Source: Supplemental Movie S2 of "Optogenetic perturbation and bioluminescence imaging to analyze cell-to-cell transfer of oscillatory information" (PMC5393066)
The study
The authors combine blue-light control of gene expression with single-cell bioluminescence imaging in cultured C2C12 mouse myoblast cells, to ask how cells respond to timed inputs of Hes1 and Notch signalling. Hes1 represses its own transcription.

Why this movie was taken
It is the no-light condition, for comparison with a movie of the same cells given blue-light pulses every 2.75 h. The cells carry a light-inducible Hes1 module (hGAVPO, not activated here) and a destabilised luciferase driven by the Hes1 promoter; brighter means more reporter expression. They are co-cultured with feeder cells that constantly express the Notch ligand Dll1. Left panel: luminescence (greyscale). Right panel: the same field with coloured marks on individual cells; colour gives the phase of each cell's reporter signal, calculated by Hilbert transform of its smoothed trace. No colour key is given. White numbers are elapsed hours, 0.0 to 17.8; about 5 min per frame, worked out from the clock and frame count. No scale bar is visible.

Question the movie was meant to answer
Without light input, how does Hes1 reporter signal behave over time in individual cells, and how do their phases compare across the field?

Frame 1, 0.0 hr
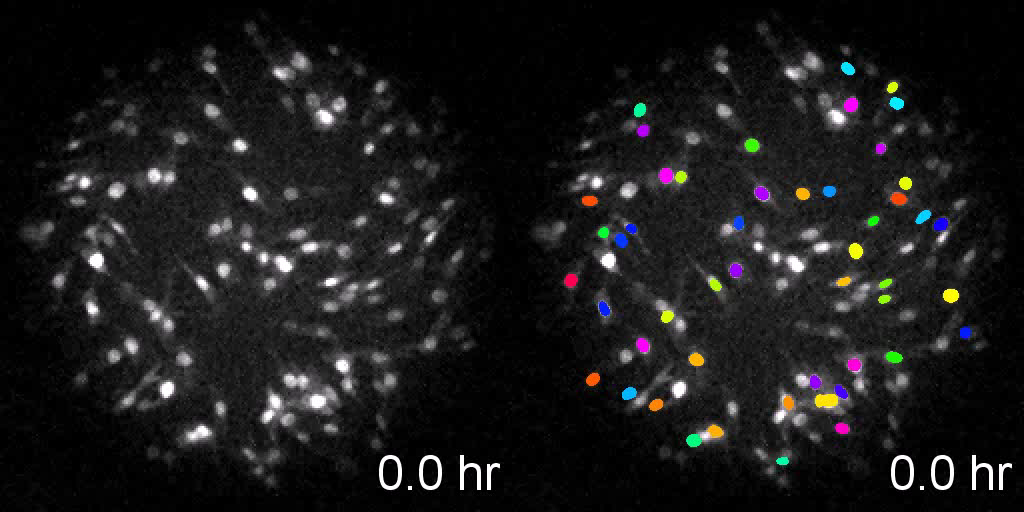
These C2C12 myoblasts carry a Hes1 feedback circuit and lie among feeder cells that present Dll1. Dll1 activates Notch on the myoblasts, and the cleaved Notch intracellular domain joins RBPJ to switch on Hes1. Hes1 protein then represses its own promoter. In other work, this delayed repression, together with rapid decay of Hes1 mRNA and protein, gives pulses about every 2-3 h. The destabilised luciferase reports promoter activity with some lag, because it must be made and then degraded. Without blue light, hGAVPO should leave the inducible Hes1 off, so the movie tests what each cell's own circuit does under steady ligand, with no shared timing cue.

At the start, the myoblasts are already expressing the reporter, but very unequally: bright cells sit beside faint ones, some rounded and others spindle-shaped with thin processes. Phase could explain part of this spread, but so could reporter copy number, cell thickness or Notch input. The phase marks are more direct evidence: they span many values, and close neighbours often differ, although a few adjacent cells match. The population therefore starts without a common phase. The unlit gaps probably hold feeder cells, which are not expected to glow. One frame cannot yet show oscillation.

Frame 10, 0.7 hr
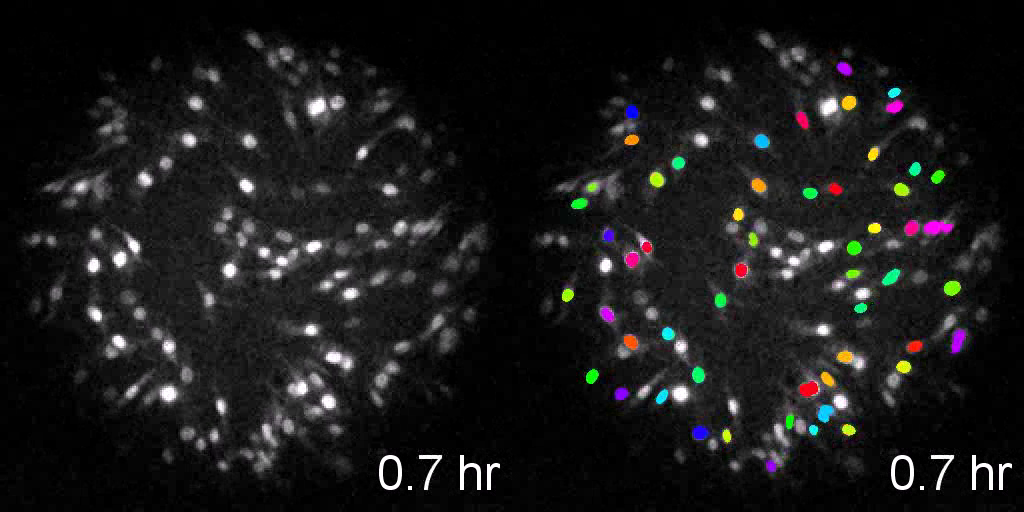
Most tracked myoblasts have moved forward through their Hes1 cycle while keeping their differences. Over 0.7 h, the phase marks step in the same order around the cycle in most cells that can be followed. Two neighbours that began far apart in phase both advance yet stay apart, so each seems to run its own clock. Cells cover unequal fractions of a cycle, perhaps because periods vary, though phase is also uneven and noisy within a cycle. A few marks step backwards abruptly, more likely through tracking or phase-estimation error than a true reversal.

The reporter itself supports ongoing dynamics: one spindle-shaped cell brightens steadily, while a bright pair at the lower edge fades. Without light-driven Hes1, these opposite changes fit Notch-supported transcription in some cells and self-repression in others, with luciferase breakdown making the falls visible. Focus or movement could add to single-cell changes, and 0.7 h is too short to show a full pulse. Shared ligand has produced no visible alignment so far.

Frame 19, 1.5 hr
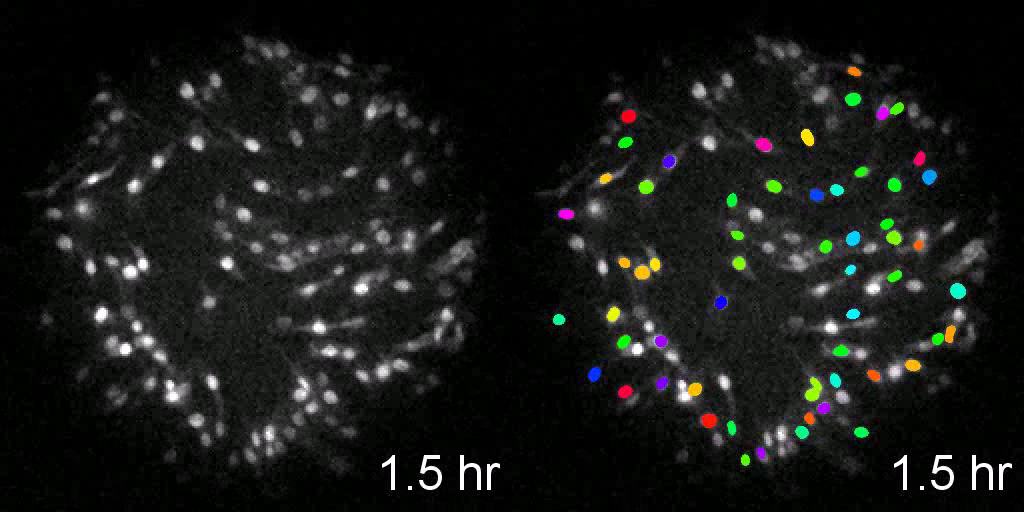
The myoblasts keep cycling at a pace that now permits a rough check. An isolated cell in the central gap and a brighter one just above it each move steadily through a little over a quarter-turn of phase in 0.8 h, keeping their offset over this interval. That implies about 2.5-3 h per cycle, near the known Hes1 pulse period, although a quarter-cycle is weak evidence. Other cells advance much less or more.

The population is mildly skewed rather than evenly mixed: about two-thirds of the marked cells sit in the falling or trough stages and few are rising, more bias than chance would give, and the marked cells dim on average. A leftover of handling before imaging could cause this; phase is also least certain near the start of a trace. Three adjacent cells near the left edge now nearly match because one that lagged caught up. Local coupling could do this, but so could chance or uneven phase speed. In the crowded lower cluster, neighbours remain far apart in phase.

Several adjacent cells in the central band dim together, as does the brightest cell near the top. Self-repression plus rapid luciferase breakdown fits, but the top cell also becomes blurred, so focus or cell shape may contribute there.

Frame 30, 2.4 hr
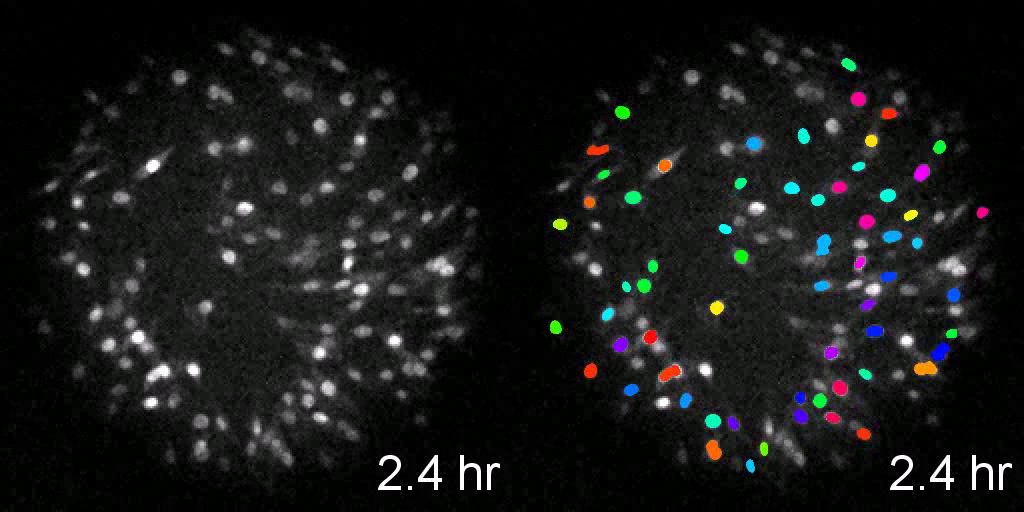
The myoblasts are moving through opposite halves of the Hes1 cycle at the same time, and they do so unevenly. The isolated cell in the central gap covers about half a turn in 0.9 h, while the cell above it advances only slightly, so the offset they held until now does not last. Many cells linger in similar phases: more than two-fifths of the marks lie near the trough, a remnant of the earlier bias toward falling stages. Phase probably runs unevenly within a cycle, although periods may differ too.

Reporter and phase now agree in places. The three matched cells near the left edge dim as they advance together, consistent with repression and luciferase loss, while the upper-left spindle cell brightens, consistent with renewed transcription.

A short column of cells right of centre advances nearly in step, and at least two brighten, probably recovering from the earlier dimming. Notch coupling or chance could explain this patch; neighbours beside it lag, and the field as a whole no longer differs clearly from a random mix.

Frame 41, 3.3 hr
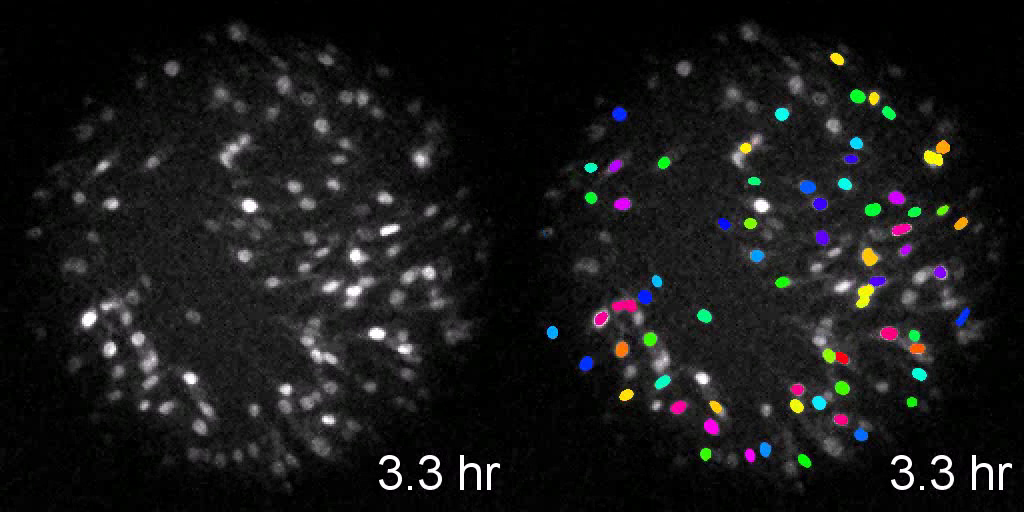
Individual myoblasts now complete recognisable Hes1 reporter pulses. The upper-left spindle cell, which had been brightening, fades as its phase moves on, the sequence expected if Hes1 represses its promoter and luciferase is degraded. Conversely, a bright cell near the left edge and two right of centre brighten as they reach the opposite part of the cycle, probably because Hes1 has decayed enough for Notch-driven transcription to resume. Phase marks at dim and bright stages therefore now match the reporter more convincingly.

The cycle runs unevenly: some cells in the central band sweep from bright to dim phases, about half a turn in 0.9 h, whereas several dim neighbours advance little after 2.7 h. They may be waiting for repression to lift, though phase estimation could exaggerate this.

Both patches I flagged as possibly coupled are separating: the left-edge trio fans out, and a mid-column cell lags those above and below. That weakens the case for lasting local coupling.

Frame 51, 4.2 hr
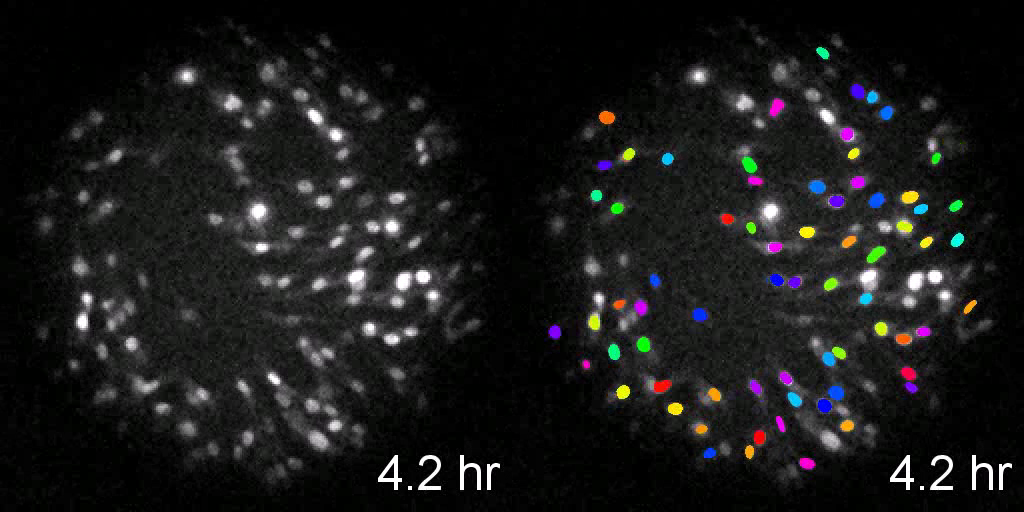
The myoblasts keep firing Hes1 reporter pulses out of step, with some cells finishing a pulse as others begin one. A left-edge cell that was rising now dims as its phase advances by about a third of a turn, while its brighter neighbour passes peak phase still bright; a bright cell in the lower right group also fades. The falls fit renewed self-repression plus luciferase loss. Meanwhile a cell in the upper right brightens steadily as its phase moves toward the bright stage. Its close neighbour, already ahead, advances faster and widens its lead, so shared ligand has not aligned the pair.

Some dim cells that looked stalled, including the isolated gap cell, now leave that stage while still faint, probably as Hes1 decays and repression lifts; another in the centre barely moves.

Several of the strongest risers, near the right edge and upper left, carry no phase mark, so the phase map samples only part of the population. Cell rounding could add to the upper-left cell's rise.

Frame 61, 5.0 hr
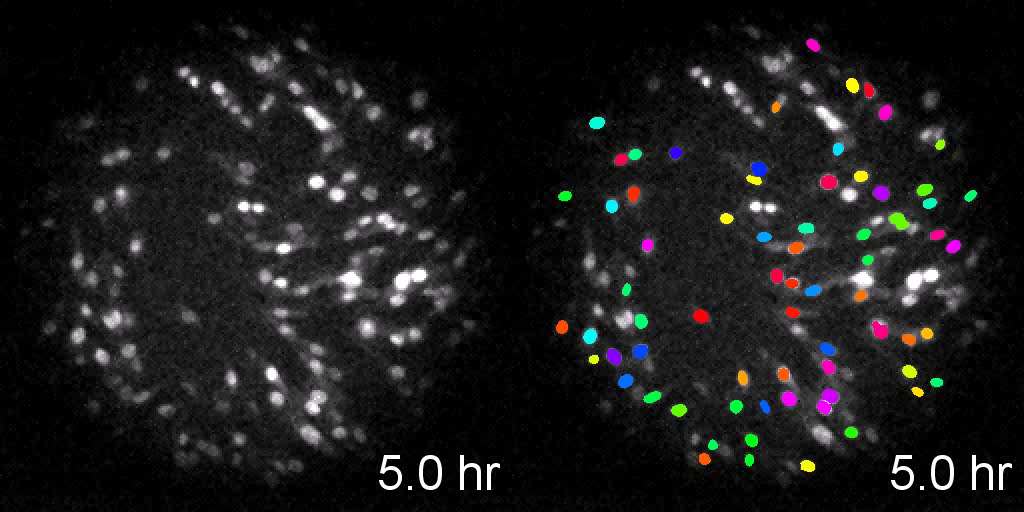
Two myoblasts divide during this interval. The very bright round cell beside the central gap elongates, pinches and separates into two similar daughters, and the unmarked bright cell near the top left does the same. The upper-left cell's earlier rise therefore probably owes much to mitotic rounding, which thickens the cell. Both daughters glow, probably because they share the luciferase already made.

Elsewhere, Hes1 pulses continue in opposing directions. Two neighbours right of centre brighten strongly as their phases approach the bright stage, and a lower-right cluster also rises, consistent with lifted repression. Along the bottom edge, several cells move together into the dim stage, as expected from self-repression and luciferase loss. The isolated gap cell nears the bright stage yet stays faint, so phase reports timing within its own rhythm, not absolute expression. Such local similarities may be coupling or chance; the field remains mixed.

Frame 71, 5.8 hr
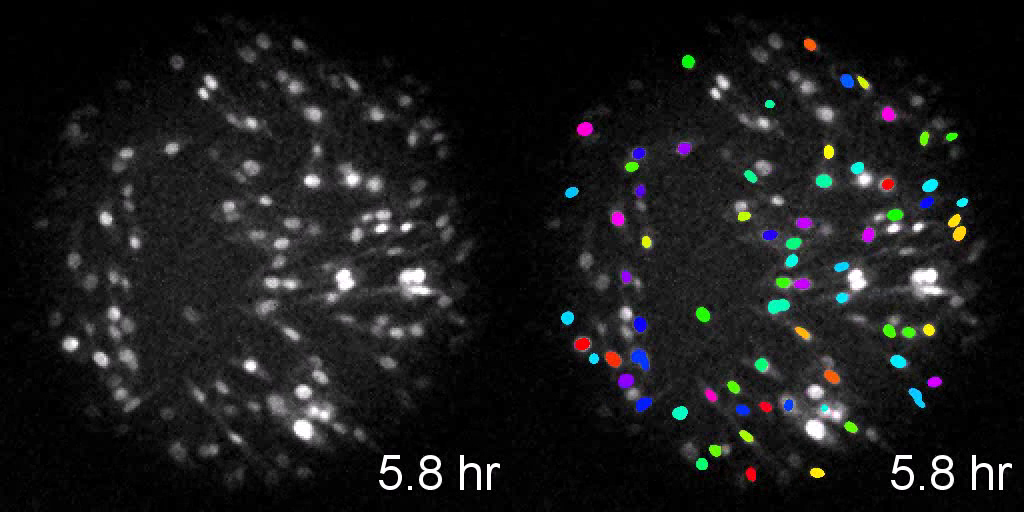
Several myoblasts now pass their Hes1 peak and enter repression, while others are still climbing. In the central column, at least three adjacent cells sweep from bright to dim phases, nearly half a turn in 0.8 h, and several fade, as self-repression plus luciferase loss would produce. A cell touching them stays in an opposite part of the cycle, so any coupling is selective at best. The isolated gap cell also passes its peak without becoming bright.

A trio toward the right edge dims too, but its trailing cell catches up with and overtakes a neighbour, which argues against stable locking. At the left edge, two neighbours reach the bright stage within an hour of each other, and one brightens markedly.

The daughters beside the central gap move apart and dim together, probably as inherited luciferase decays. The brightest lower-right cell becomes compact and much brighter; mitotic rounding may add to its reporter rise, but it has not divided.

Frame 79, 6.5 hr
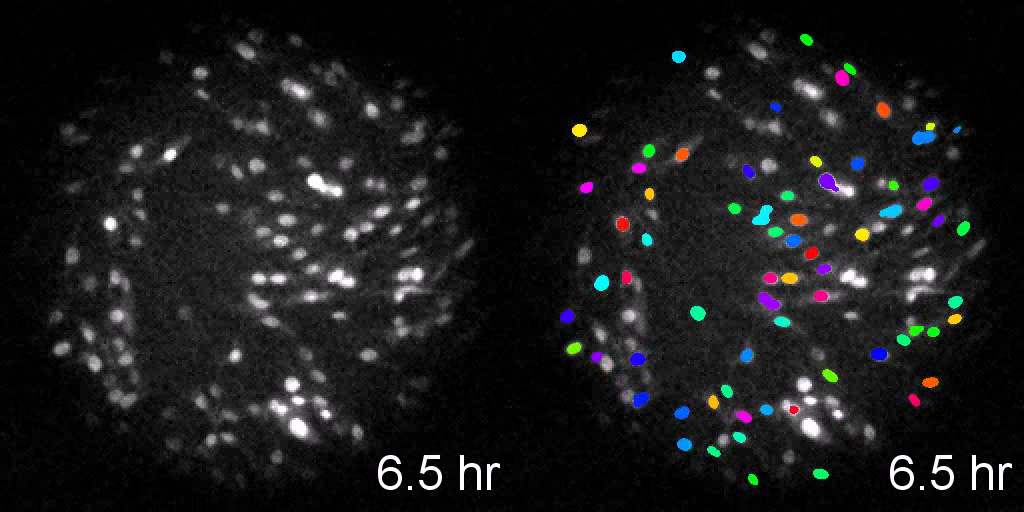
Several central myoblasts leave the dim stage within a short time of each other and start another Hes1 pulse, presumably because falling Hes1 lets Notch restart transcription. Two cells in the central column advance half a turn or more in 0.7 h, two others about a third, and three of them brighten. The contacting cell that was ahead of them passes its peak over the same time, so the group shares a trend without one common phase. Coupling or chance could explain this. Following the rapid descent just before, the fastest of these climbs complete a cycle in about 1.5-2 h, shorter than the usual 2-3 h, but their brightness changes little, so phase estimation could be following small fluctuations.

The upper-left spindle cell brightens through its peak, while a bright left-edge cell fades into the dim stage, consistent with repression and luciferase loss. The isolated gap cell and a trio toward the lower right edge linger there, so dwell time varies greatly.

One of the top-left daughters now lies beside a different bright cell, its sister having faded and moved away, and both cells of this new pair dim. The compact lower-right cell stays bright without dividing, so imminent mitosis is unconfirmed.

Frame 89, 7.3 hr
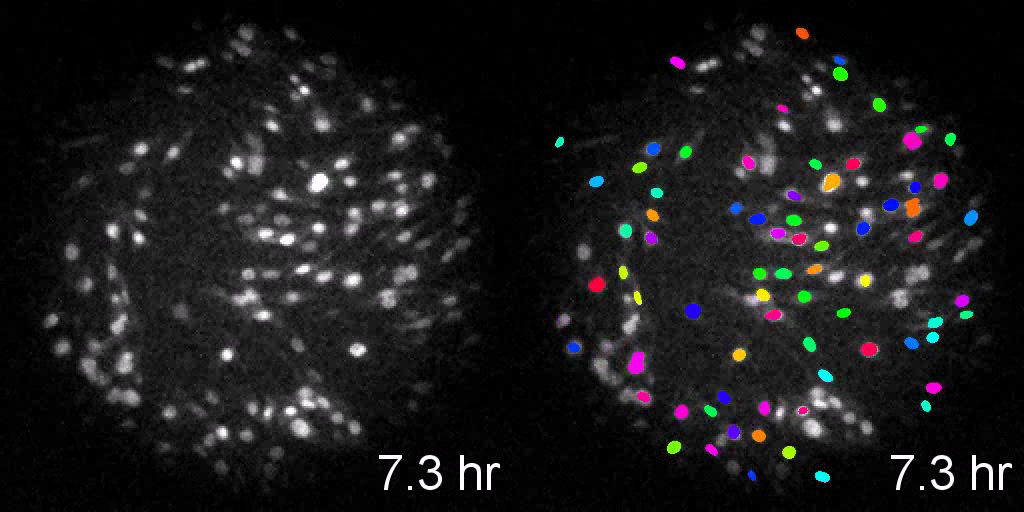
The central myoblasts hand the Hes1 pulse from one set of cells to another rather than firing together. Two neighbours with contrasting phases in the central row pass into the dim stage and end close in phase because the leader slows and the follower catches up; this needs uneven phase speed, not coupling. Just above them, two adjacent cells brighten as they near their peak, while cells beside them have already left it, so Notch-driven activation and self-repression coexist within a few cell widths.

A clear rise also occurs in a cell right of the gap, which becomes very bright as its phase reaches the peak, and in another above the gap. The left-edge bright cell and upper-left spindle cell fade past theirs, consistent with repression and luciferase loss.

The isolated gap cell's phase advances, then steps back, so my earlier timing claims from this faint cell deserve little weight. The compact lower-right cell dims without a visible division, making a falling reporter pulse more likely than imminent mitosis.

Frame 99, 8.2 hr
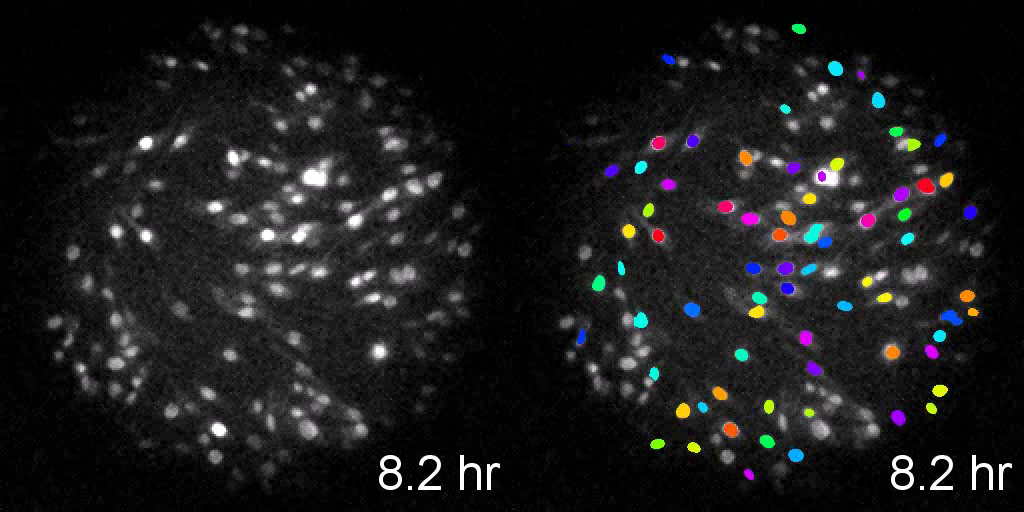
The myoblasts continue their staggered Hes1 pulses, but division now clearly distorts one rhythm. A bright cell right of centre rounds, elongates and separates into two adjacent daughters, while its phase mark runs through nearly a full turn in 0.9 h. Mitotic shape change and shared luciferase probably drive that apparent cycle, rather than a real Hes1 pulse. The brightest cell, just above the central cluster, also swells and broadens as its phase races ahead; it may be dividing or overlapping a neighbour.

Other cells give cleaner pulses. Two upper-left neighbours brighten together as each advances by about a third of a turn, keeping their offset and fitting release from repression, while a cell low in the gap dims as its phase moves into the dim stage, fitting self-repression and luciferase decay. In the central row, several neighbours leave the dim stage at slightly different times, so local similarity persists without alignment. The isolated gap cell's phase jumps again, so it remains unreliable.

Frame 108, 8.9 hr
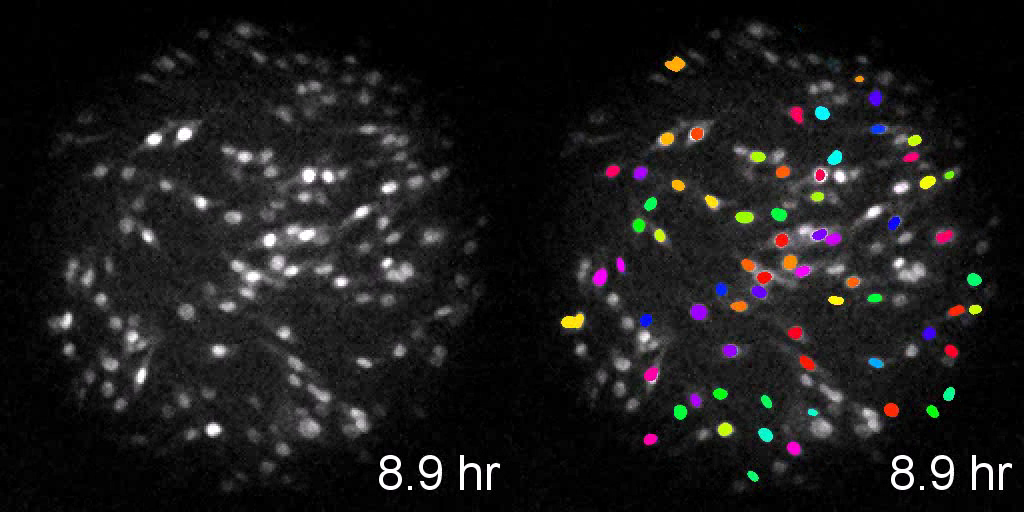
Division again cuts across the myoblasts' Hes1 rhythms. The bright round cell in the sparse lower-right region elongates, splits and separates into two dim daughters. The phase mark runs from bright to dim stages in under 0.7 h, so rounding, partition of luciferase and flattening probably explain much of that apparent fall. The swollen cell above the central cluster resolves into two similarly bright cells, which favours division over the overlap I left open. Its phase steps back on separation, confirming that the estimate is unreliable there.

Elsewhere the pulses look cleaner. At least three central neighbours climb out of the dim stage and reach their peak nearly together, as expected once Hes1 decays and Notch can restart transcription. Cells just above them move past their peak into the falling stage. In the upper-left pair, the lagging cell brightens and nearly catches its leader, which lingers near peak; uneven phase speed could do this without coupling. The field stays mixed.

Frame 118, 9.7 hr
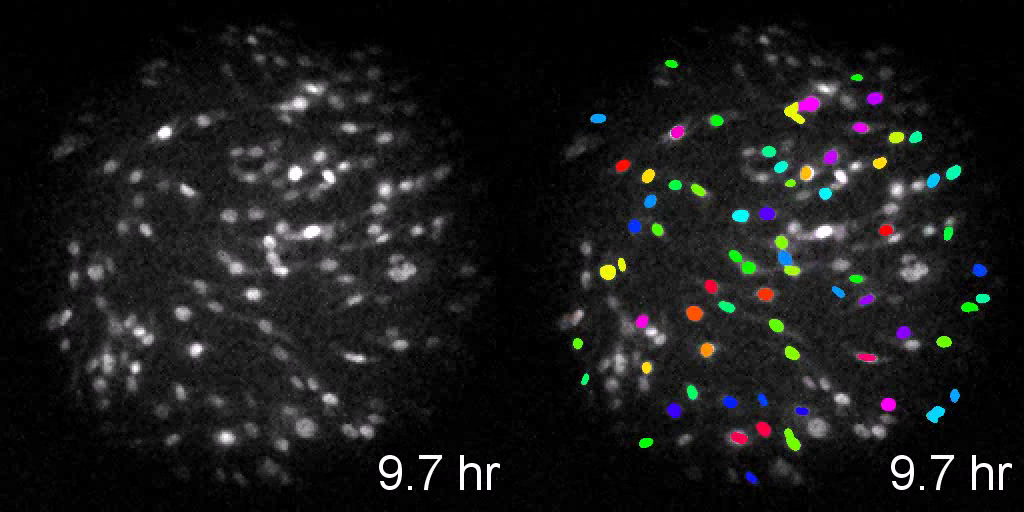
Many central myoblasts now move past their Hes1 peak into repression, while cells just below and to their left are still climbing. At least three neighbours in the central group pass from the bright stage toward the dim one in 0.8 h, and several fade, as do two spindle cells below them. Self-repression plus luciferase breakdown explains this. Over the same time, three cells in the gap reach or pass their peak phase, and the upper two brighten by about a quarter or more, while the lowest was already bright. The group shares a trend with a delay between subgroups, not a field-wide phase; coupling or chance could explain it.

The upper-left pair, which had nearly matched, separates: one cell fades while the other stays bright after only a shallow dip. Its phase leaps ahead, so that apparent cycle is doubtful, but the differing reporter levels argue against stable locking. Near the top, a dim cell brightens as its phase climbs, probably released from repression, although contact with a neighbour may add signal. The two cells above the central cluster move apart, both bright, supporting division.

